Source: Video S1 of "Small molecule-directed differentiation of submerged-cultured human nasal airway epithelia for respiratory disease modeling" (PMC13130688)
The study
The authors grow basal cells from human nasal brushings on ordinary plastic under medium, add a Notch-pathway inhibitor (DAPT) and a BMP inhibitor (DMH1), and test the cultures as models of primary ciliary dyskinesia, cystic fibrosis and RSV infection.

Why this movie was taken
It belongs to the comparison of cilia in submerged and air-liquid interface cultures, and in healthy and primary ciliary dyskinesia donors. It should show a submerged culture from a healthy control; the frames carry no donor label, so a patient culture cannot be fully excluded. Single grey bright-field panel, no fluorescent marker visible. Such cultures were washed with PBS and filmed in 96-well plates at 37 °C with a 40× objective, at 200 frames per second or more. The printed clock runs from 0 to 2.123 s. Scale bar 50 µm.

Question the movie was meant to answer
Is there ciliary movement in this culture, where in the field is it, and how fast and regular is it?

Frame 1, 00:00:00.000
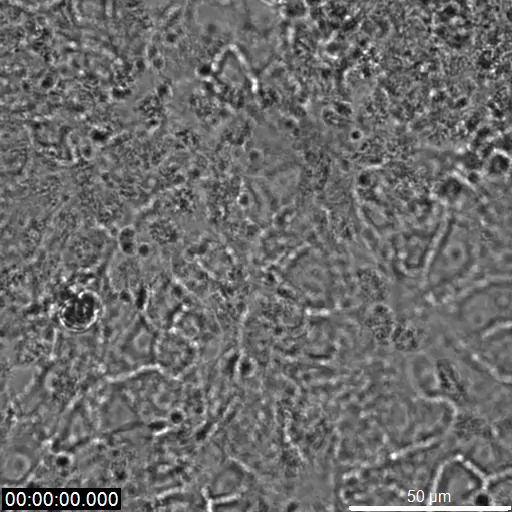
This is a human nasal epithelium grown from basal cells, the airway's stem cells, on plastic under medium. Notch signalling normally holds neighbouring cells back from the multiciliated fate, so DAPT should release more of them to build basal bodies and cilia, while DMH1 lowers BMP signalling, which otherwise restrains differentiation. In a mature multiciliated cell, a couple of hundred apical cilia beat as dynein arms use ATP to slide axonemal microtubules; healthy human airway cilia manage very roughly 10 beats per second near body temperature, so two seconds should capture many cycles. In primary ciliary dyskinesia that beat is typically absent, stiff or disordered.

At this moment the cells form a confluent, uneven sheet: refractile borders join neighbours, and some broad, flat cells show a pale nucleus with a nucleolus, probably less differentiated. Between them lie finely granular patches, some about the size of a single cell apex, denser toward one corner of the field. These could be ciliary tufts seen from above, but cytoplasmic granules, secretory vesicles or surface mucus would look similar without a marker. A dark, rounded body about 12 µm across is probably a dying or shed cell. A still cannot show beating; rapid, repeating, locally confined flicker in those patches would identify working cilia.

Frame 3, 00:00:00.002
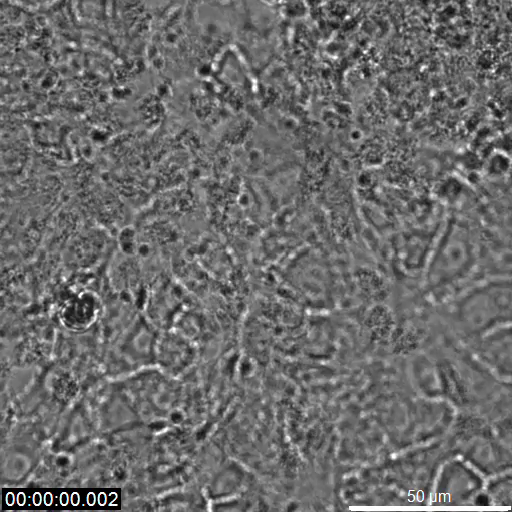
Multiciliated cells here are very probably moving their cilia already. Several granular patches, each about the size of a cell apex, rearrange their texture within themselves: one near the middle of the upper field draws out into an oblique streak, another toward the lower edge of the sheet darkens, and others loosen or shift sideways. Neighbouring borders, nuclei and the rounded body stay put, so neither stage drift nor focus explains this. Vesicles carried by motors at about 1 µm/s, or jostled by diffusion, would move only nanometres to tens of nanometres in 2 ms, which weakens the earlier granule alternative for these patches. Dynein-driven bending of cilia fits better, although such a large change suggests the printed interval may be too short.

The patches change in different ways, so neighbouring cells are probably at different stroke phases. The broad, nucleated cells show no such motion. No stroke has yet repeated, so frequency and regularity remain unknown, and motion alone does not exclude primary ciliary dyskinesia.

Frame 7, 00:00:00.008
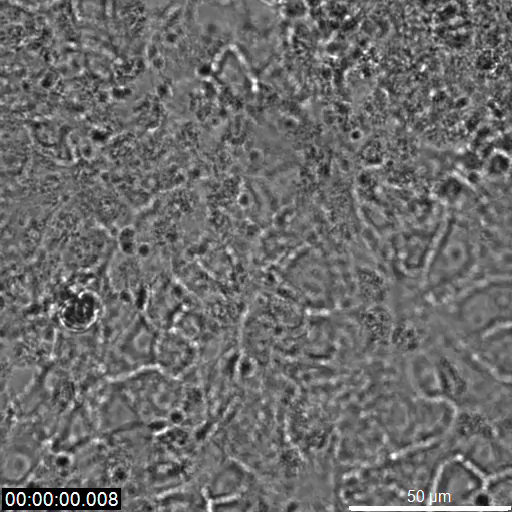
The multiciliated cells are carrying their cilia through part of a stroke, and the change is progressive rather than random. Below the bright bent border in the upper field, the tuft drawn into an oblique streak gathers into a rounder patch, then opens out again. A tuft to its right first condenses into dark clumps, then starts to loosen. Probably the cilia swing together from lying over to standing nearer the optical axis, which changes how they overlap and scatter light. Dynein-driven bending would do this; drifting mucus should instead carry material across cell borders.

Tufts are out of step: one near the lower left edge fades while, toward the lower right, one of a close pair condenses and another nearby darkens. That suggests weak coordination between cells here, though not necessarily disease. The flat, nucleated cells remain still. No tuft has clearly completed a cycle, so frequency and regularity stay open.

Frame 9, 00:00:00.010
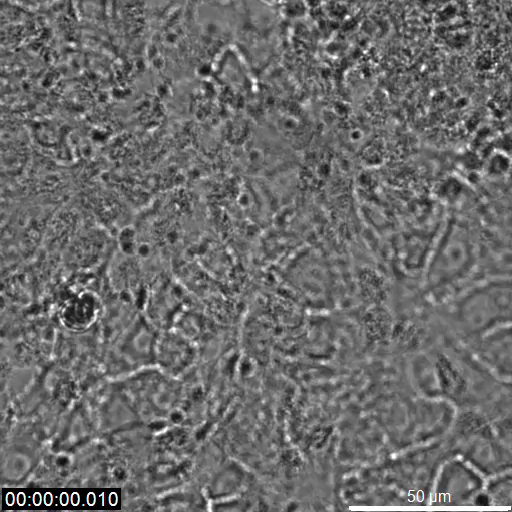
The ciliated cells are still part-way through their strokes, and separate tufts are now at different phases. Toward the lower right, one tuft of the close pair, which had condensed, spreads and fades. The tuft below it pulls from a broad striped patch into a compact dark wedge, while the next one down loses nearly all its granularity. In the upper middle field, an irregular, elongated tuft rounds up, and fine parallel streaks sharpen in a patch farther down. These streaks are probably aligned cilia lying over, with fading marking cilia that have spread or left the focal plane.

These changes continue in one direction through the interval, as sliding-driven bending would predict, whereas random flicker would reverse. The flat nucleated cells and rounded body stay still. The clock's steps of just over 1 ms per frame are probably too short: companion films from this study run at about 5 ms per frame, so some 40 ms may really have passed since the start, and stroke speeds should not be read from the printed times. Neither a full beat nor its direction can be read yet, so frequency and any wave between cells remain open.

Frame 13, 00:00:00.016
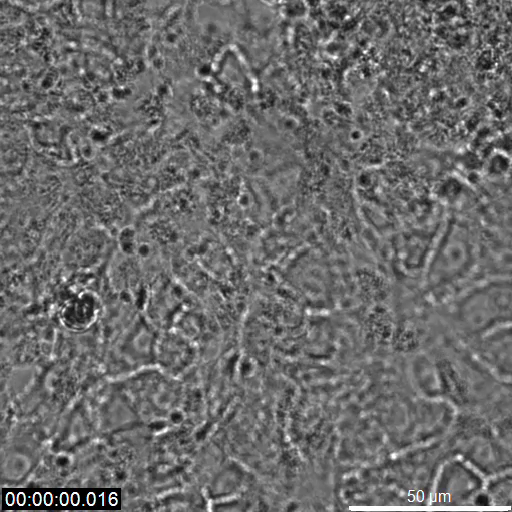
The multiciliated cells complete their first full beat about now. The rounded tuft left of centre and a tuft below and to the right of the central smooth area have both left their starting forms and come back close to them. Toward the lower right, the tuft that had lost its granularity darkens by 0.013 s and pales again by 0.016 s, while the compact wedge above it reopens into a broader, speckled patch. Return movement is what dynein should produce as sliding switches between opposite sides of the axoneme, and it argues further against drifting mucus.

Not every cell is back at its start: the tuft at the foot of the bent border in the upper field and one of the close pair toward the lower right are still away from their opening forms. Each tuft stays within its own territory, so no travelling wave is evident.

A beat in 16 ms would mean over 60 per second, far too fast for airway cilia. At the 5 ms per frame of the companion films, the twelve frames last about 59 ms, near 17 beats per second, so the printed steps are almost certainly too short here. One cycle cannot yet show regularity.

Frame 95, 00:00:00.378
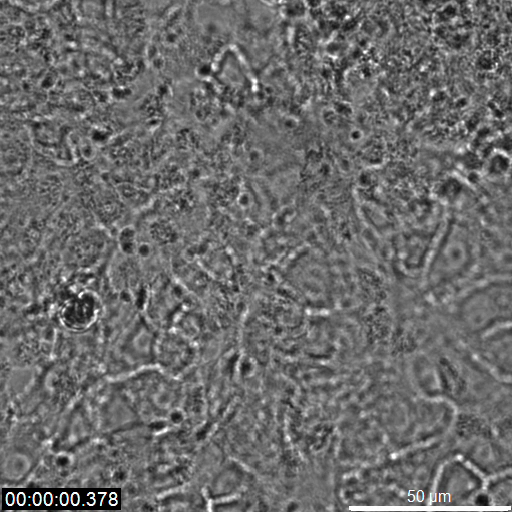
The multiciliated cells have sustained their beating, with the same tufts active in the same territories. One rounded tuft left of centre is compact near 0.319 s, streaked by about 0.329 to 0.334 s, regathers at 0.339 to 0.349 s, fades and is compact by 0.378 s. Its neighbour to the upper right spreads, then returns at 0.378 s close to the form it had at 0.319 s. Such repetition is what alternating dynein activity would produce. The rounded tuft crosses two similar, but not identical, postures per beat, so its period is about 59 ms, near 17 beats per second. That is faster than the 10 to 13 usually reported for healthy nasal cilia [PMC7545929].

Other cells keep other rates. The tuft at the foot of the bent border takes about 70 ms, near 14 per second, and two touching tufts toward the lower right beat at about 12 and 18 per second. Touching cells with unlike rates must slip past each other, which explains much of the disorder between tufts.

The clock now advances about 5 ms per frame; with the start counted at the same pace, nearly half a second has passed. Flat cells, junctions and the rounded body have not moved. This argues against an immotile form of ciliary dyskinesia, but not against every form.

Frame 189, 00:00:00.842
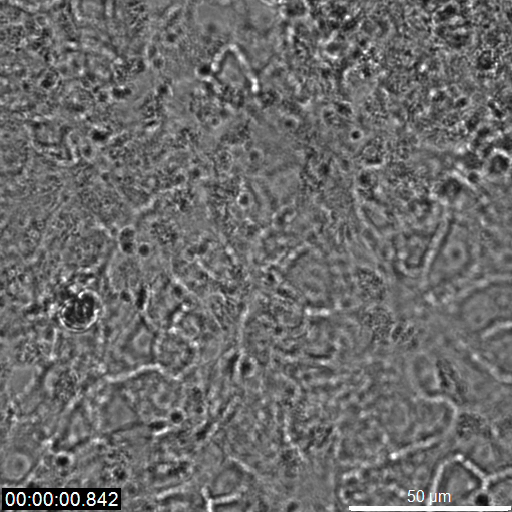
The multiciliated cells are holding a steady beat: over roughly eight more cycles, the same tufts stay active in the same territories with no obvious loss of vigour, so ATP supply and dynein activity are probably keeping pace. Below and to the right of the central smooth area, one tuft shows short parallel streaks at 0.783 s, probably cilia lying over side by side. It passes through darker, speckled forms and shows similar streaks again at 0.842 s. The rounded tuft left of centre is compact at 0.783 s, about 0.802 to 0.812 s and 0.842 s, with streaked or faded phases between. Together these favour about 59 ms per beat, near 17 per second, the lower end of my earlier range. Washing away mucus may have lightened the load and sped the beat.

Neighbouring tufts still peak at different moments. The rounded body and small surface particles stay put, so no directed transport is visible, though they may simply be attached.

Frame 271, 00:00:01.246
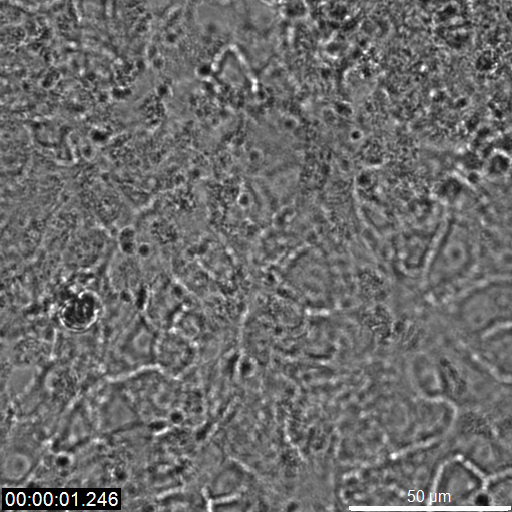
The followed multiciliated cell left of centre is still beating at about 17 per second, with the same tufts active across the field and no visible sign of fatigue. Its rounded tuft is compact at 1.187 s, streaked and paler by about 1.202 s, compact around 1.217 s, open again near 1.232 s and compact at 1.246 s. Its end states match each other better than the middle one does, supporting two crossings of a similar posture in each 59 ms beat. Its neighbour to the upper right also regains its starting form, at the same rate but at a different moment.

The tuft beside the smooth cell keeps a slower rhythm. Over many cycles it repeats about every 64 ms, near 16 per second, although in this one beat it comes close to its 1.187 s form by 1.246 s. Cell-by-cell pacing would explain the persistent lack of synchrony. Motile cilia at these rates do not exclude ciliary dyskinesia: in other work, a DNAH11 defect left one patient's cilia hyperkinetic but ineffective [PMC7690114], and stroke shape cannot be judged from above here.

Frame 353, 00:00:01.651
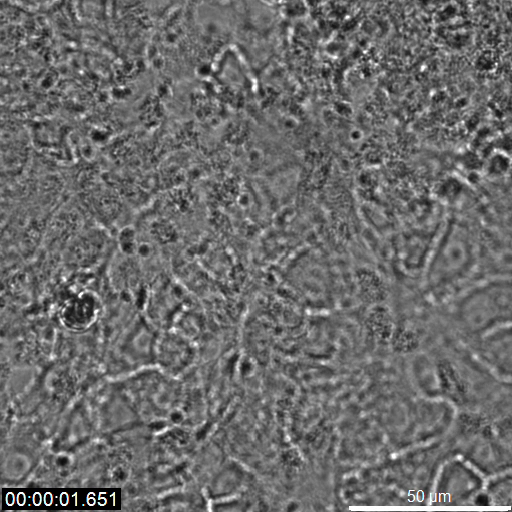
The multiciliated cells have kept beating without visible slowing or loss of active tufts, so ATP-driven dynein sliding is probably still well supplied. The rounded tuft left of centre is compact at 1.591 s, streaked by 1.601 to 1.606 s, compact again near 1.621 s, open and paler by 1.631 to 1.636 s, and compact at 1.651 s. The forms on either side of the middle pass differ, which supports the earlier reading of one full beat with two crossings of a similar posture. That gives about 60 ms, still near 17 beats per second.

Its upper-right neighbour has already gathered by 1.636 s, while the rounded tuft is still open, so these adjacent cells remain out of step. The tuft beside the smooth cell again returns only approximately to its starting form, consistent with a slightly different rhythm or stroke-to-stroke variation.

The flat cells, junctions and rounded body have not moved, so motion remains confined to the ciliated apices and shows no net transport.

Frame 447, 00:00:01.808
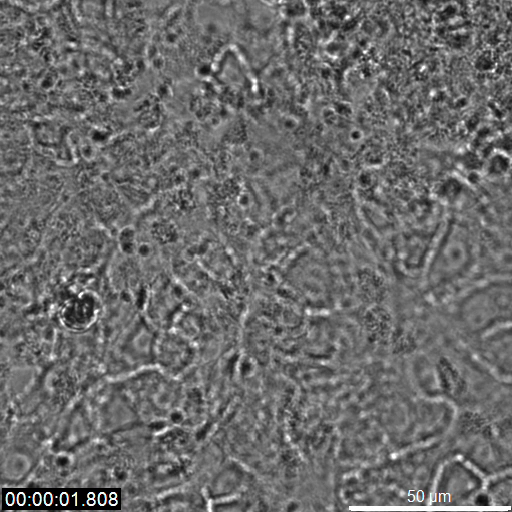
The followed multiciliated cell is holding the same beat after about 38 cycles, with no visible slowing and the same tufts active across the field, so dynein still appears well supplied with ATP. The printed clock falls back by about 0.3 s within this stretch, from 1.789 to 1.487 s, but the tufts pass through that moment without a break in their strokes, so the cells have really been beating for about 2.2 s. The rounded tuft left of centre is compact at 1.748 s, streaked by 1.763 to 1.768 s, regathers near 1.773 to 1.778 s, is open and paler around 1.788 to 1.798 s and is compact again at 1.808 s. That is another 59 ms beat, or about 17 per second. Its upper-right neighbour is instead most condensed near 1.793 to 1.798 s, so the two remain at different phases.

The tuft beside the smooth cell gathers, lengthens and opens around a pale centre, but it has only roughly regained its 1.748 s form by 1.808 s. That fits its slower beat, near 16 per second, and argues against one rate shared by all cells. Flat cells and the rounded body remain in place.

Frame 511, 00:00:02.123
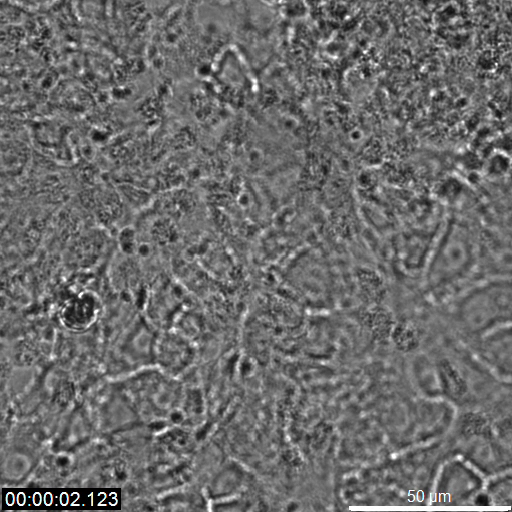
The multiciliated cells are still beating at the end of the record, about 43 cycles in for the followed cell, with no visible slowing; because of the clock's faults, about 2.5 s have really passed. The rounded tuft left of centre is compact at 2.064 s, spread and faint by 2.079 to 2.084 s, regathered at 2.094 s, streaked from 2.104 to 2.114 s and compact again at 2.123 s: another 59 ms beat, near 17 per second, this time counted from the opposite half of the stroke. Its upper-right neighbour gathers in between. Over the whole film their offset has shifted by only about a tenth of a cycle, so these two cells share a rate and hold a steady phase difference.

Most cells do not match like this. Rates are fairly uniform within each apex but differ from cell to cell, mostly between about 11 and 20 per second, and are lower in the crowded corner of the upper field. The tuft beside the smooth cell, near 16 per second, slips steadily against the rounded one.

The flat cells and rounded body have not moved. The epithelium therefore has scattered, fast, individually regular cilia, without visible waves or transport. Coordinated clearance probably also needs aligned basal bodies and denser ciliation, neither measured here.

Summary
Basal cells in this submerged nasal epithelium have probably produced a patchy sheet in which multiciliated cells sit among flat, nucleated, non-beating cells. Dynein arms use ATP to slide axonemal microtubules, and each cell's tuft bends back and forth within its own apex. Tufts changed from the earliest frames, and some had completed a full beat by the frame printed 0.016 s. A tuft left of centre then repeated every 58 to 60 ms to the end, about 43 beats, with no visible slowing.

The kymograph crosses another tuft, at the foot of the bent border in the upper field. It shows about 35 cycles confined to roughly 12 µm, about one cell apex, while the surface on either side stays still. Counted over the true length of the film, that is near 14 beats per second, so this cell is slower. Most neighbours differ in rate or phase, and no wave or net transport appeared. In vivo, clearance also needs aligned strokes and dense cilia. The inhibitors probably favoured ciliation, but without an untreated culture the movie cannot show that.

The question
The movie answers this mostly. Ciliary movement is present over about a quarter of the field: densely through the upper half, especially one upper corner, and as isolated tufts in the lower half on both sides. It is absent from the flat cells. Rates are mostly about 11 to 20 beats per second, with a median near 16 and a slower group, near 13, in the crowded corner. The followed tuft beats at about 17, repeating between 1.187 and 1.246 s, 1.591 and 1.651 s, and 2.064 and 2.123 s. The printed clock is unreliable: it runs too slowly for the first 25 frames and jumps back by about 0.3 s once, although the beating continues evenly. At the usual 4.9 ms per frame the film lasts about 2.5 s, and these rates rest on that. Beating is fairly regular within most tufts, with small cycle-to-cycle differences, but not synchronous across the field. An immotile form of ciliary dyskinesia is unlikely; healthy status and normal stroke shape are not established.

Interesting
1. Each cell seems to set its own rate. Two touching tufts toward the lower right beat at about 12 and 18 per second, whereas the rounded tuft and its upper-right neighbour share a rate and hold a nearly fixed phase offset. A distant lower-left tuft also matches that rate, so matching alone does not prove coupling. In zebrafish nose, unequal rates likewise limit synchrony to local patches [PMC9940908]. I am sure of the spread, less of its cause. Mapping rate and phase against ciliated-cell density, and raising medium viscosity, would test it.

2. The kymograph's slanted bands look asymmetric and keep the same slant from cycle to cycle. This could reflect distinct power and recovery strokes, but one line through overlapping cilia could produce it too, so confidence is low. Side-view high-speed imaging with basal-foot staining would show stroke shape and polarity; beads would show local flow.

3. Flat, non-beating cells cluster mainly toward the right and lower edges, while tufts are denser elsewhere. Differentiation may vary with local crowding or Notch activity. The patchiness is clear, but the cells' identity is a guess. Staining for acetylated tubulin, FOXJ1 and KRT5, with seeding density and DAPT dose varied, would test it.

